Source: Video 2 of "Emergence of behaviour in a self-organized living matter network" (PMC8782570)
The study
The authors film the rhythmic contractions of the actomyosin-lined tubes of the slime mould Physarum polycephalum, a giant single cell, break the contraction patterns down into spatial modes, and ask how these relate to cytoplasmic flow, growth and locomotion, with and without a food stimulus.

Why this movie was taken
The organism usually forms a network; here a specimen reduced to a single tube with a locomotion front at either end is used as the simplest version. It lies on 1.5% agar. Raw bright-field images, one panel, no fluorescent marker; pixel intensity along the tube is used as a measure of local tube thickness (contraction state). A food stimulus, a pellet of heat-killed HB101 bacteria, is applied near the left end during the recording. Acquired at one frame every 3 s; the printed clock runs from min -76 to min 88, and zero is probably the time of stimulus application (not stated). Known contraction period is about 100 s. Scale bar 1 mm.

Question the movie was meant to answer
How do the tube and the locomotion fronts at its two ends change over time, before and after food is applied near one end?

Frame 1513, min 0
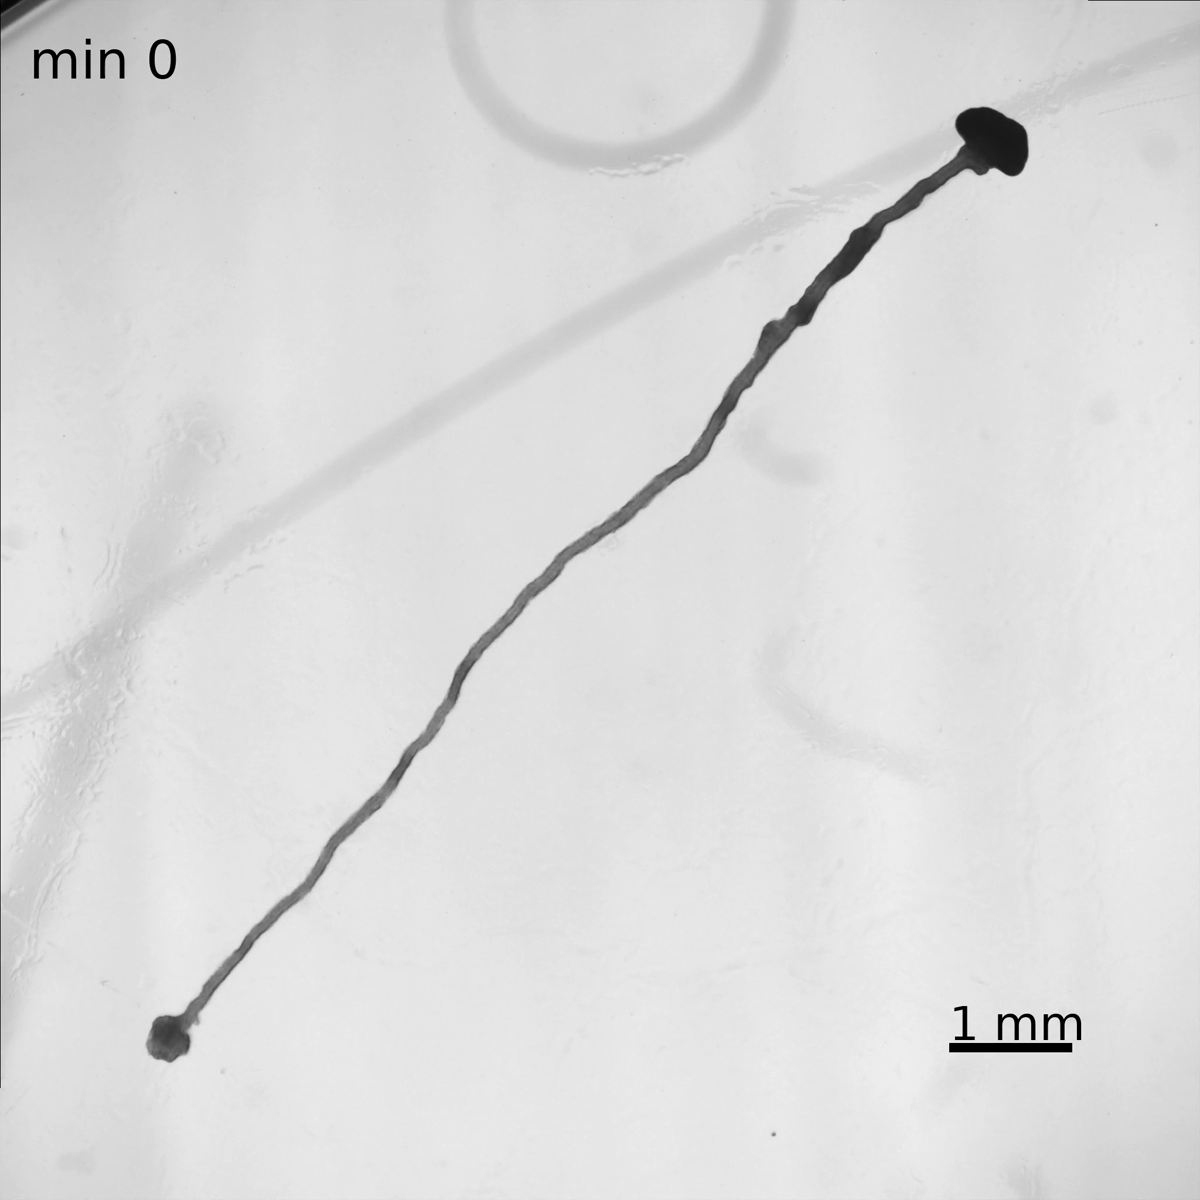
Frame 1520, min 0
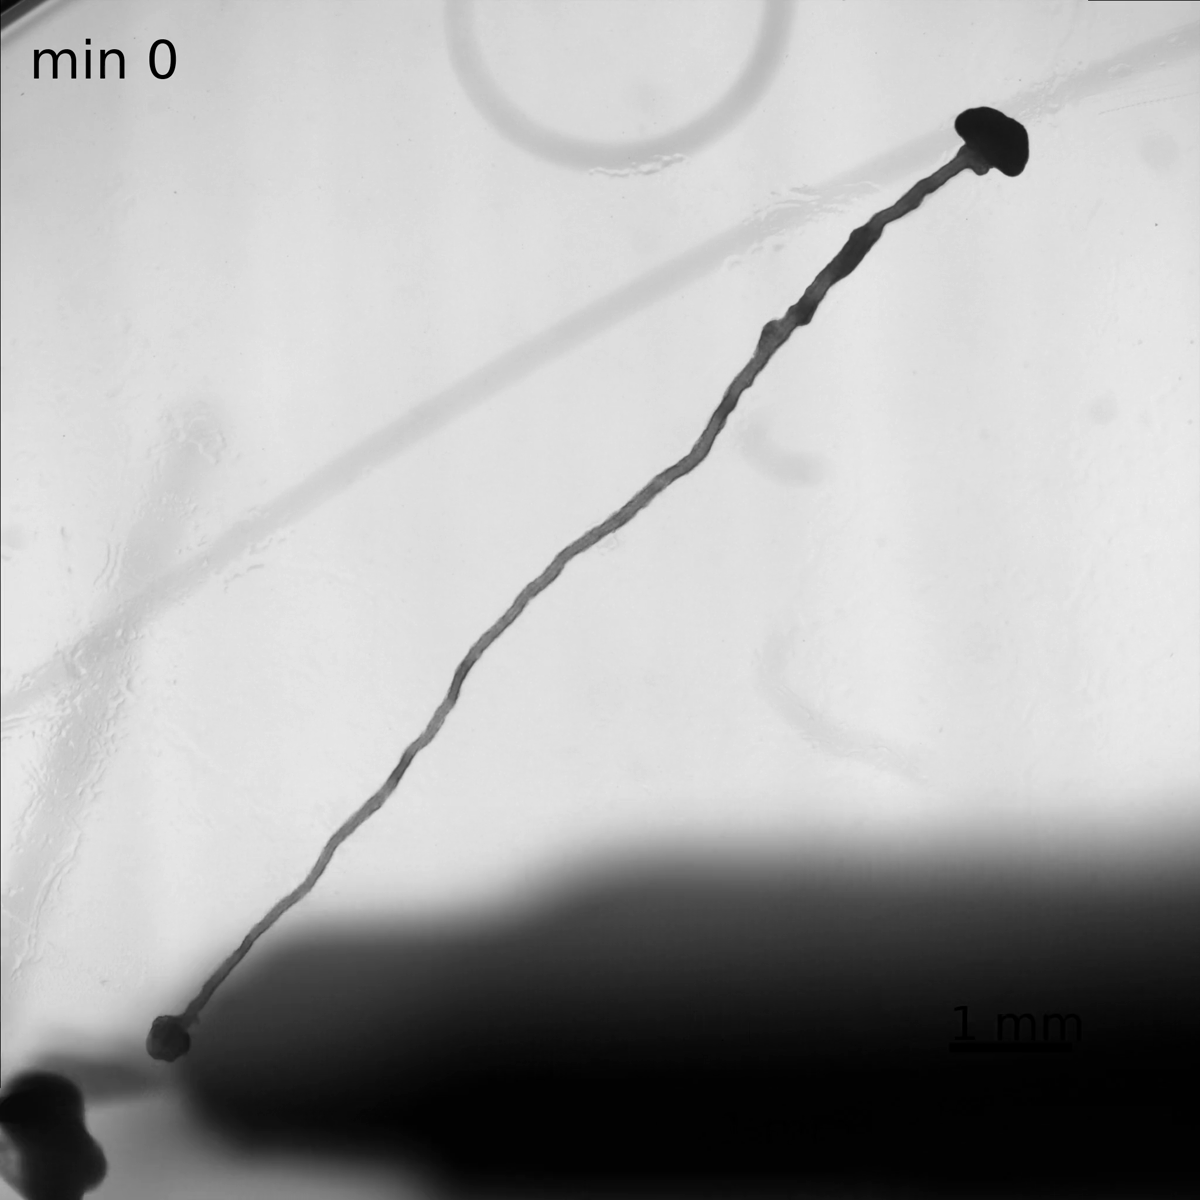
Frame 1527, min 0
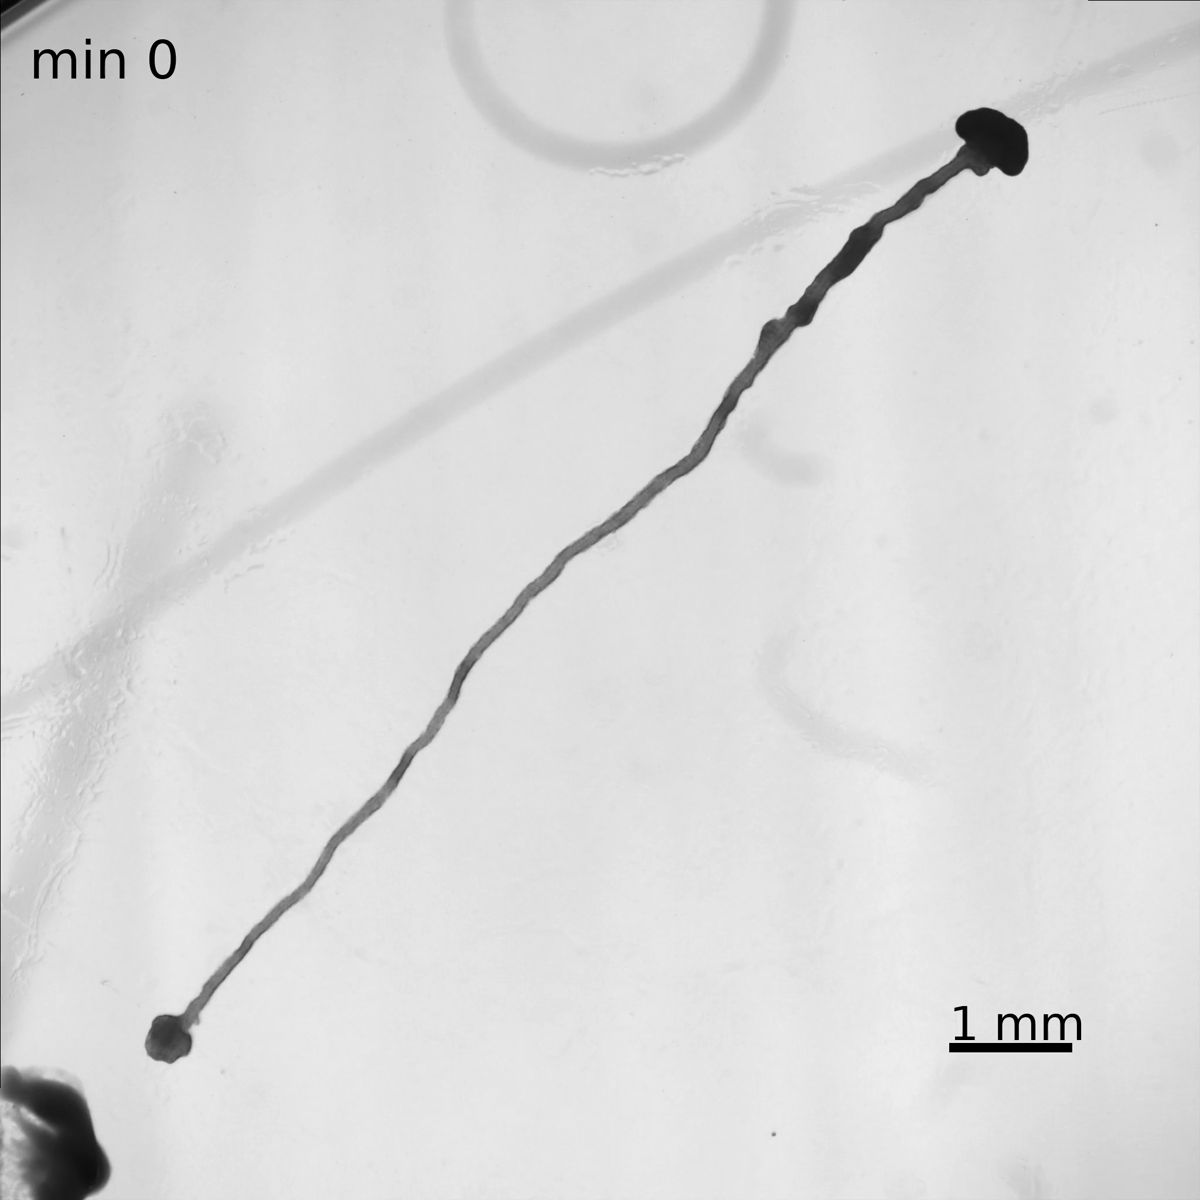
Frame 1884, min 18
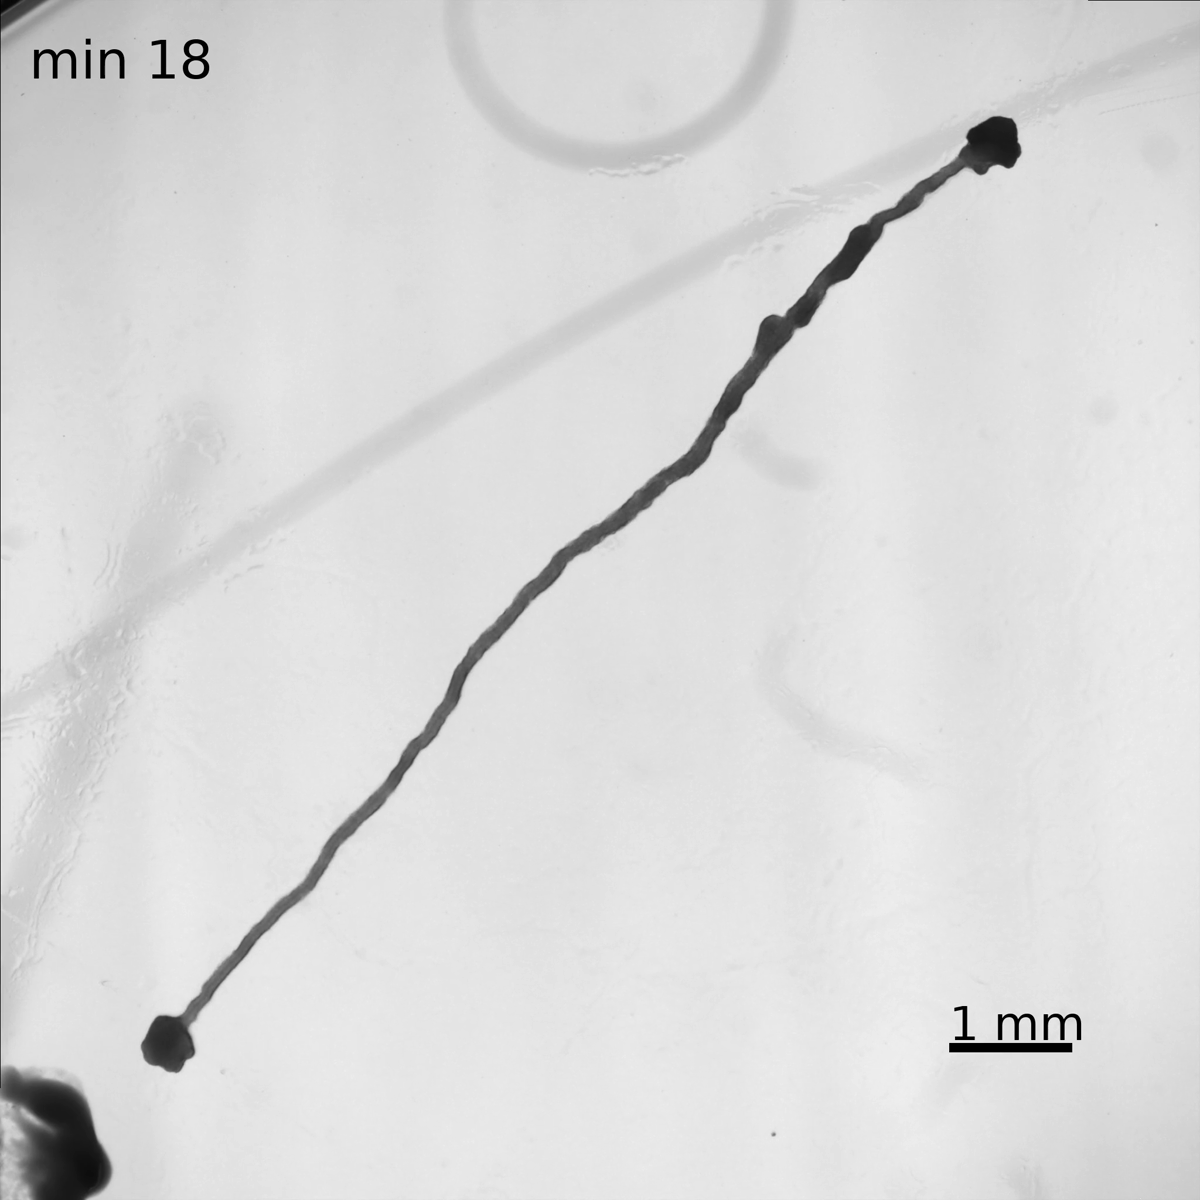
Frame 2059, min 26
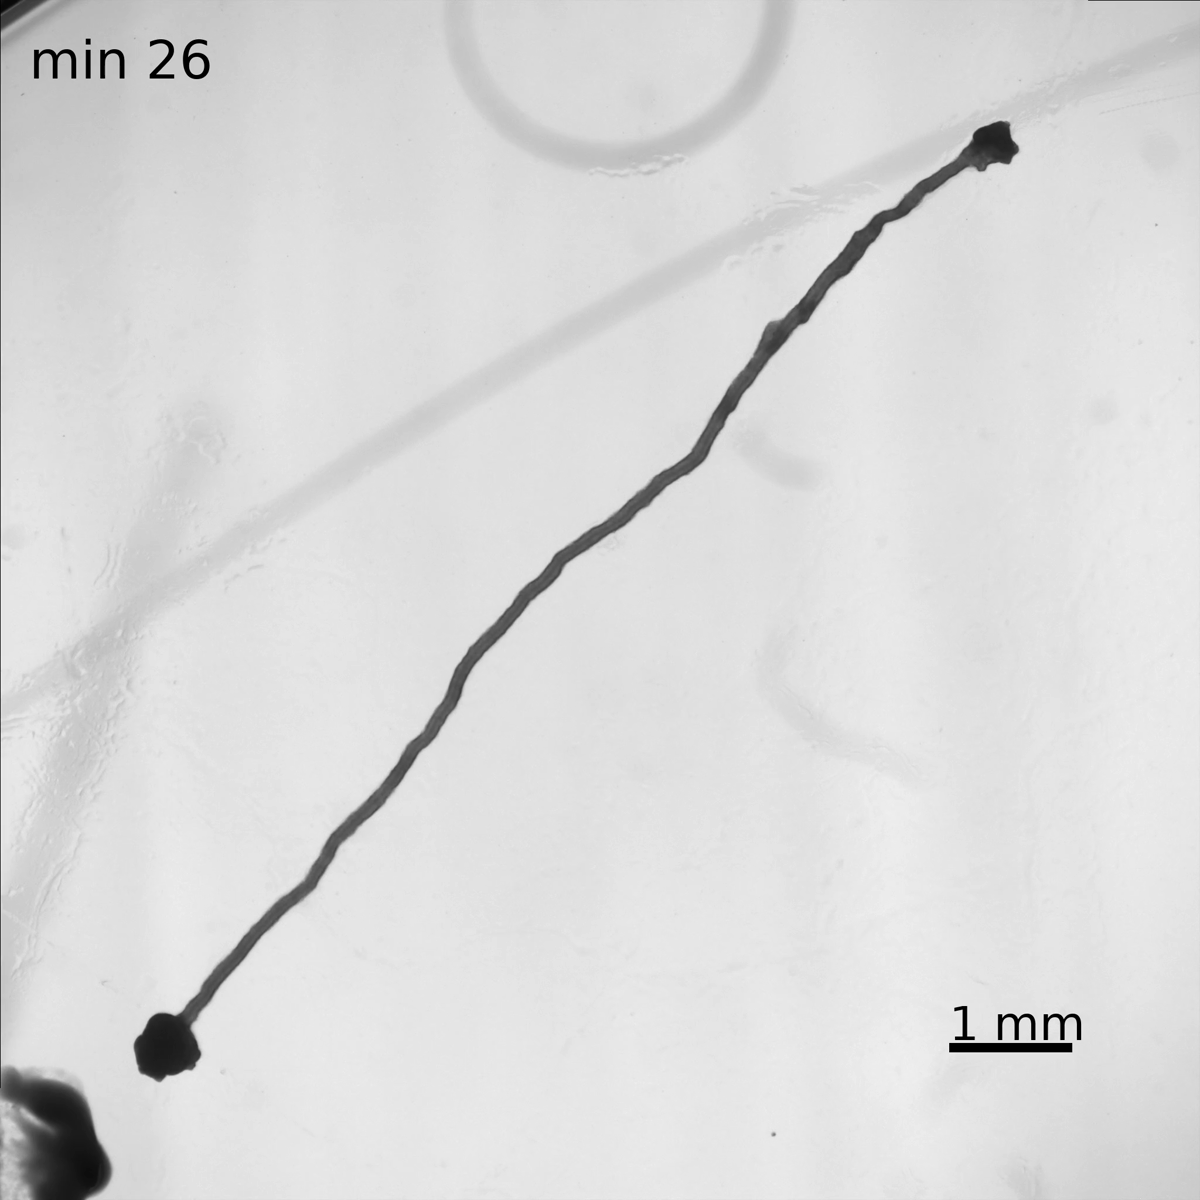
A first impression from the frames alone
The far end gives up its cytoplasm before the food-side end begins to gain. Seen in frames: the right cap is a broad, dense crescent at min 0, already smaller by min 8 to 13, and a small angular knob by min 22. The left cap stays pale until about min 12 and is clearly denser by min 18. A local attractant that softens the near cortex (known from related work) would predict gain at the left first, or both changes together. Diffusion through agar across about 0.6 mm probably needs minutes, and the far end is about 10 mm further. Inference: the first response may be release or stiffening at the far front. The trigger could be a cell-wide mechanical or electrical signal, airborne bacterial volatiles, a humidity or light change while the dish was handled, or a spontaneous turn already under way, since right-cap growth was levelling off before feeding. A loss-first order would mean that reorientation starts by letting go of the old front.

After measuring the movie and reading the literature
Far end shrinks before food end swells
In the one slime-mould tube filmed, the end far from newly placed food began shrinking within a few minutes of the food's arrival and the food-side end began to swell only about 15 minutes later, but its growth had already stalled before the food came and the one network filmed did not show this gap.

The tests that would decide the cause (inert pellet, tool sweep alone, sealed chamber, a second tube) do not exist in this paper. The order of events is measured in one tube; its trigger and the movement of cytoplasm are not tested.

The order is real. Cycle-averaged absorbance of the right cap, far from the food, begins to fall at about the moment the pellet arrives (best fits -1.6 to -0.1 min, intervals several minutes wide); the food-side cap begins net gain at 14.1-14.7 min. The lag is 14.8-16.0 min, 95% range 11.2-19.0, in six of six threshold and boundary settings. Material in the rest of the cell reaches its minimum at the same time, so opacity of the right cap does not create the order.

Between -2 and +12 min the far tube and bulge gain while the near half and left cap scarcely change; from 12 to 20 min those fill. That switch coincides with reordered contractions, after which the far side leads, matching the authors' left-travelling wave. Storage in a compliant tube and later delivery is therefore the preferred account. It is not proven: gains exceed the right cap's loss by about 67%, and by about 44% after the strongest stray-light correction.

Whether food triggered the release is undecided. Against: right growth slowed at -12.5 min and left loss had probably ended before feeding; contraction phase reorganised at -13 to -10 min; a cap empties into the tube at 38-54 min without a new stimulus; and the network's fan shrank well before its feeding. For: refilling of the rest of the cell at min 0 is steeper than at any earlier time in seven of seven windows, although right-cap loss is so in only two of seven.

The long gap repeats in 0 of 1 other movie: tissue beside the network's pellet gains at about 2.5 min, with fan loss at 0.3-1.7 min or, by absorbance, before feeding. This weakens agar diffusion as the sole reason for the wait, with the pellet 0.70 mm from the left cap.

Figure 5B already plots the asymmetry and the earlier plateau from this recording, though the text read describes only a reversal. A published circuit model treats elastic tubes as fluid stores, and delayed vein adaptation is known. What remains is a fitted lag and the location of the gain in one specimen.

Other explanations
1. Wholly spontaneous turn, pellet irrelevant to the release (about 0.25). For: stall at -12.5 and phase reorganisation at -13 to -10; slow swings elsewhere in the film; in the network the fan stops growing and shrinks about 20-30 min before feeding (Figure 3-figure supplement 2). Against: refill of the rest of the cell at min 0 beats every pre-feeding time in 7 of 7 windows.
2. Far-front release or stiffening as a first response to a cell-wide signal, volatiles or handling (about 0.12). For: timing, and no local left gain. Against: timing CI includes times before the pellet; no jump in smoothed phase or amplitude at min 0; 0 of 1 repeat in the network. Controls missing.
3. Local softening at the food end draws cytoplasm, the gain being hidden by tube filling (about 0.11). For: Video 1 and the model in PMC6478327. Against: near half and left cap stay almost flat to min 12 while the far tube fills; left-cap oscillation falls from min 2 to 10.
4. Measurement artefact (about 0.02). Against: area, thresholds and the tube-plus-left minimum agree. Saturation does affect the size of the right-cap loss, but not the order.
Slow agar diffusion alone is a weak account of the wait (pellet 0.70 mm from the left cap; network responds in about 2.5 min to a pellet about as close by eye), but is not excluded for this specimen.

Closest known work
Nearest: PMC8782570 (opened, passages and figures), same recording; Figure 5B already plots the lag. Left as new: a fitted lag with interval and the segment-by-segment location of gain, which is a measurement rather than a new phenomenon.
PMC6478327 (opened, passages): local softening draws net flow to the stimulated side; elastic walls act as capacitors, so inflow can inflate a tube and reduce its output. Same: storage principle. Differs: mesoplasmodia, no food-reversal time course in the passages read.
PMC10234634 (opened, passages): vein radius follows shear rate with 1-3 min delay, and fluid conservation couples distant veins. Differs: spontaneous remodelling, shorter delay.
Alim et al. 2017 and Kramar and Alim 2021, cited by the source paper, were not found by search and were not opened; they could hold closer results.

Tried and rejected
First absorbance map used a wrong mask; discarded and redone. Stray-light correction improved the budget but did not close it. Placebo ranking over the whole film: 6-min break at min 0 rarely exceeded, 8-min break exceeded at 6-10% of times for the right cap and non-right sum; repeated with pre-feeding times only. A pellet-locked jump in phase or amplitude was looked for and not seen (18-s sampling, smoothed over minutes; phase periods near min 0 unreliable). Segment change-points near min 0 too wide to order. Video 1 fan absorbance and dark area disagree on onset; the crop also includes network tissue. Not possible here: sham pellet, tool-only sweep, sealed chamber, food at the dominant end, replicate tubes.

